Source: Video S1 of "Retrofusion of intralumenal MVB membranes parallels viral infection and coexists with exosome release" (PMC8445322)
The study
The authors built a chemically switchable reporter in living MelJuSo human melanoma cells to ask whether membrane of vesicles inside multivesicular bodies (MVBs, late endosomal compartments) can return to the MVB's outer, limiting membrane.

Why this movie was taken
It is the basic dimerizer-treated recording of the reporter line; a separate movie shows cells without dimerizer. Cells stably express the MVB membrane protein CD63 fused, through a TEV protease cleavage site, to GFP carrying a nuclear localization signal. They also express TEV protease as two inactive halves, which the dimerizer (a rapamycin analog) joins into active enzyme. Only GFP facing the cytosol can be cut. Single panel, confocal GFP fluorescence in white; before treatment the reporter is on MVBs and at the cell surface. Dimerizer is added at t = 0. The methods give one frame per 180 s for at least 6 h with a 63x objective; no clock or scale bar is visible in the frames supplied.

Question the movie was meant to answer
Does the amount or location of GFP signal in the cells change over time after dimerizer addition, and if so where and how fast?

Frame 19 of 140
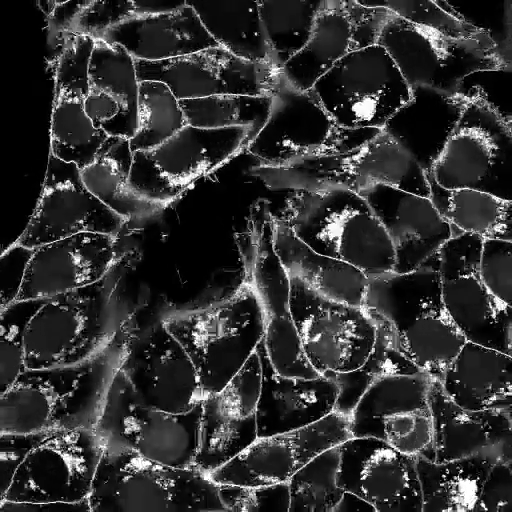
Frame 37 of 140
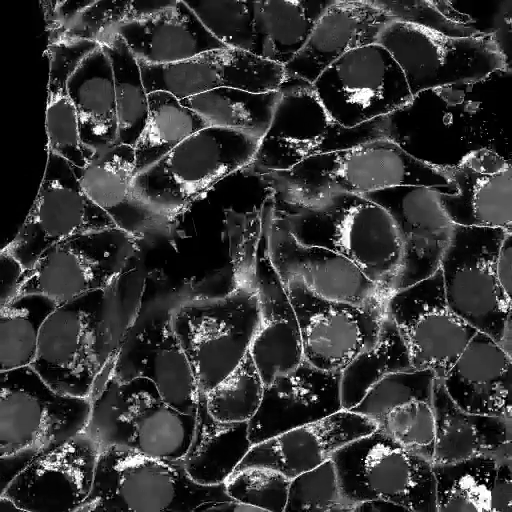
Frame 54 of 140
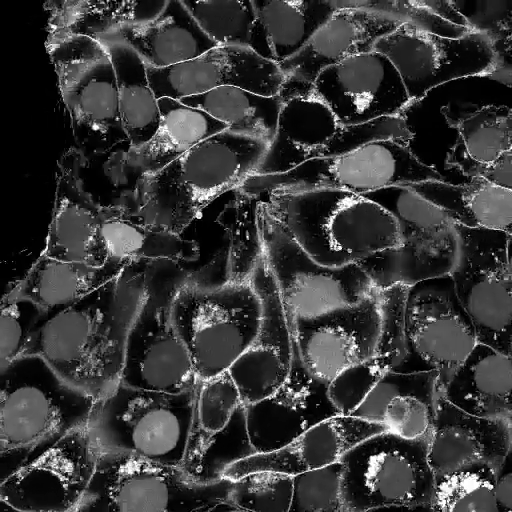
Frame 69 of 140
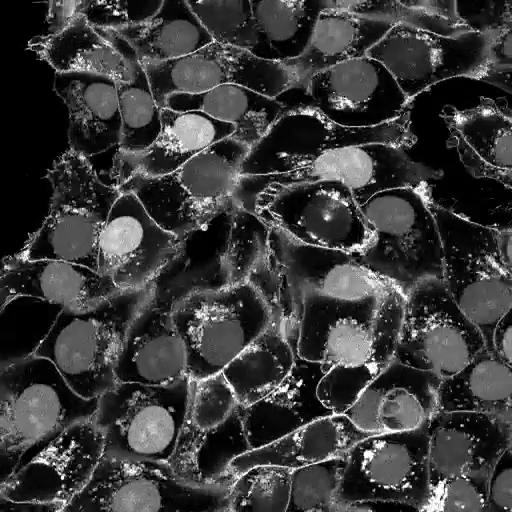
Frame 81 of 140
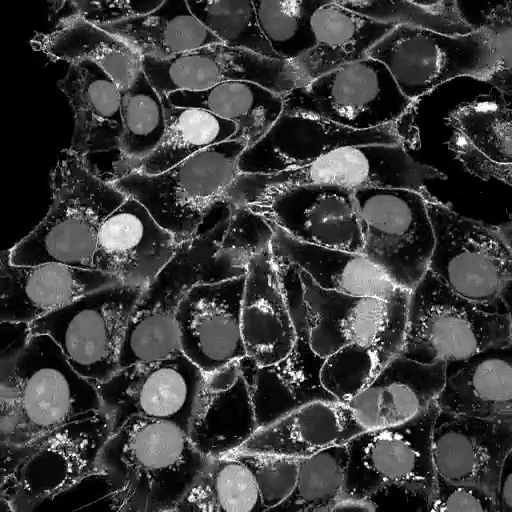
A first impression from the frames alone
The exposed surface reporter outlasts much of the MVB reporter while GFP-NLS release continues without a plateau. Frames: nuclei brighten from about 1 h to 7 h at a nearly constant pace. MVB signal falls in responders, but borders beside bright nuclei still carry CD63 at the end. Knowledge: the surface tag faces the cytosol and should be cuttable from the start, so a simple exposed-first model predicts early border loss, then slowing. Inference: either the surface pool is resupplied (recycling, synthesis, back-fused MVB membrane arriving there), or TEV cuts it poorly. Which of these holds decides whether the long nuclear rise can be read as back-fusion. A border shared with a poor responder may hide the loss.

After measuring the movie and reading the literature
Cell edges between responding cells do fade
In this one recording, edges between two drug-responding cells lost about half their reporter by seven hours (22 of 23 edges fell below 70% of their start), so the surface reporter does not clearly outlast the reporter on internal compartments, although nuclei keep brightening throughout.

What the movie cannot settle comes first: no surface-only substrate, synthesis block or endocytosis block was filmed, and there is no second treated recording. The cause of slow surface loss is therefore untested.

The reader saw edges still carrying CD63 beside bright nuclei and asked whether the exposed surface pool outlives the endosomal one. Two parts hold. Responder nuclei brighten after a lag, at 28 to 22 grey levels per hour, without a plateau (20 unsaturated nuclei). MVB signal falls to 58% in 23 responders by my measure and stays near 101% in 21 untreated cells; the authors' corrected curve reaches about 44%.

The headline does not hold. An edge sums two membranes, so a poor responder can keep it bright. I traced the brightest continuous line between tracked neighbours with nuclei masked. Between two responders edges ended at 44% of start, with 22 of 23 below 70%, against 2 of 15 without dimerizer. Edges touching a poor responder had a median of 82% but were very variable, with 4 of 11 below 70%, so the shared-edge effect is clear on average and not in every pair. A second background gave 46, 93 and 95%.

Whether edges fade before MVBs is not shown. Edge signal was below MVB signal in most pairs (16 of 23 at 1.2 h, 14 of 18 at the end), but in subsets sharing no cell this was mostly not significant, and 7 of 15 untreated edges also dipped early. The safe statement is that edges fall about as far as MVBs. The end residue, 31 against a tracing floor of 25, should not be over-read.

Slow cutting is the simplest cause, by inference: the LAMP1 construct, almost all exposed, also takes hours, and TEV misses some exposed reporter. Bafilomycin stills look as if edges fade while MVBs stay (by eye). Against this, some 6 h stills keep clear edges, and surface CD63 traffic makes some resupply plausible.

The caution about the nuclear rise is already printed: the authors say surface cleavage also feeds nuclei and use only endosomal decay. Video S2 analyses this very recording and shows a flat 'cyt+mem' curve beside falling vesicles; it pools cytosol, edges and poor responders. Splitting edges by neighbour is the only addition, in one field.

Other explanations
1. Surface resupply by recycling, synthesis or arriving back-fused membrane: contributes to some degree about 50%, main cause about 15%. For: CD63 passes over the plasma membrane; a residue persists; S1C and S3A edges at 6 h. Against: mature fraction still near 90% at 6 h; not needed. Untested.
2. Surface GFP specially protected from TEV, about 5%. Against: 22 of 23 responder edges fall below 70%.
3. Edge loss is bleaching, focus or loosened contacts, about 10%. Against: untreated edges stay at 99%. Not excluded: this field also spreads to close a gap, which the control does not.
4. Tracing artefact: real in a check (paths ran through nuclei), removed by masking. Remaining MVB puncta and the path floor bias towards persistence, not loss.

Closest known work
Nearest: PMC8445322 (opened, source). Same recording, same nuclear and vesicle curves, explicit caution on surface-derived nuclear GFP, LAMP1 and DMM controls. Left as new: only the split of edges by responder status, one field, 23 pairs.
PMC8289845 (passages opened): CD63 passes transiently over the plasma membrane in HeLa, with an antibody-uptake assay; supports possible resupply; no cleavable tag.
PMC7704260 (abstract only): CD63 reaches late endosomes via the plasma membrane.
PMC11482626 (abstract only): TEV cuts a plasma-membrane-anchored construct. Four searches found no paper comparing surface and MVB loss of such a reporter.

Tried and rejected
Edge tracing without a nuclear mask showed edges rising to 148%; paths ran through nuclei, discarded. Early floor from random strips was useless because strips included edges. n13, n15, n20 were left out of pairs (tracking). My first claim that edges fade before MVBs by 1.2 h was dropped: 7 of 15 controls also dip below 90% then, and non-cell-sharing subsets are mostly not significant.

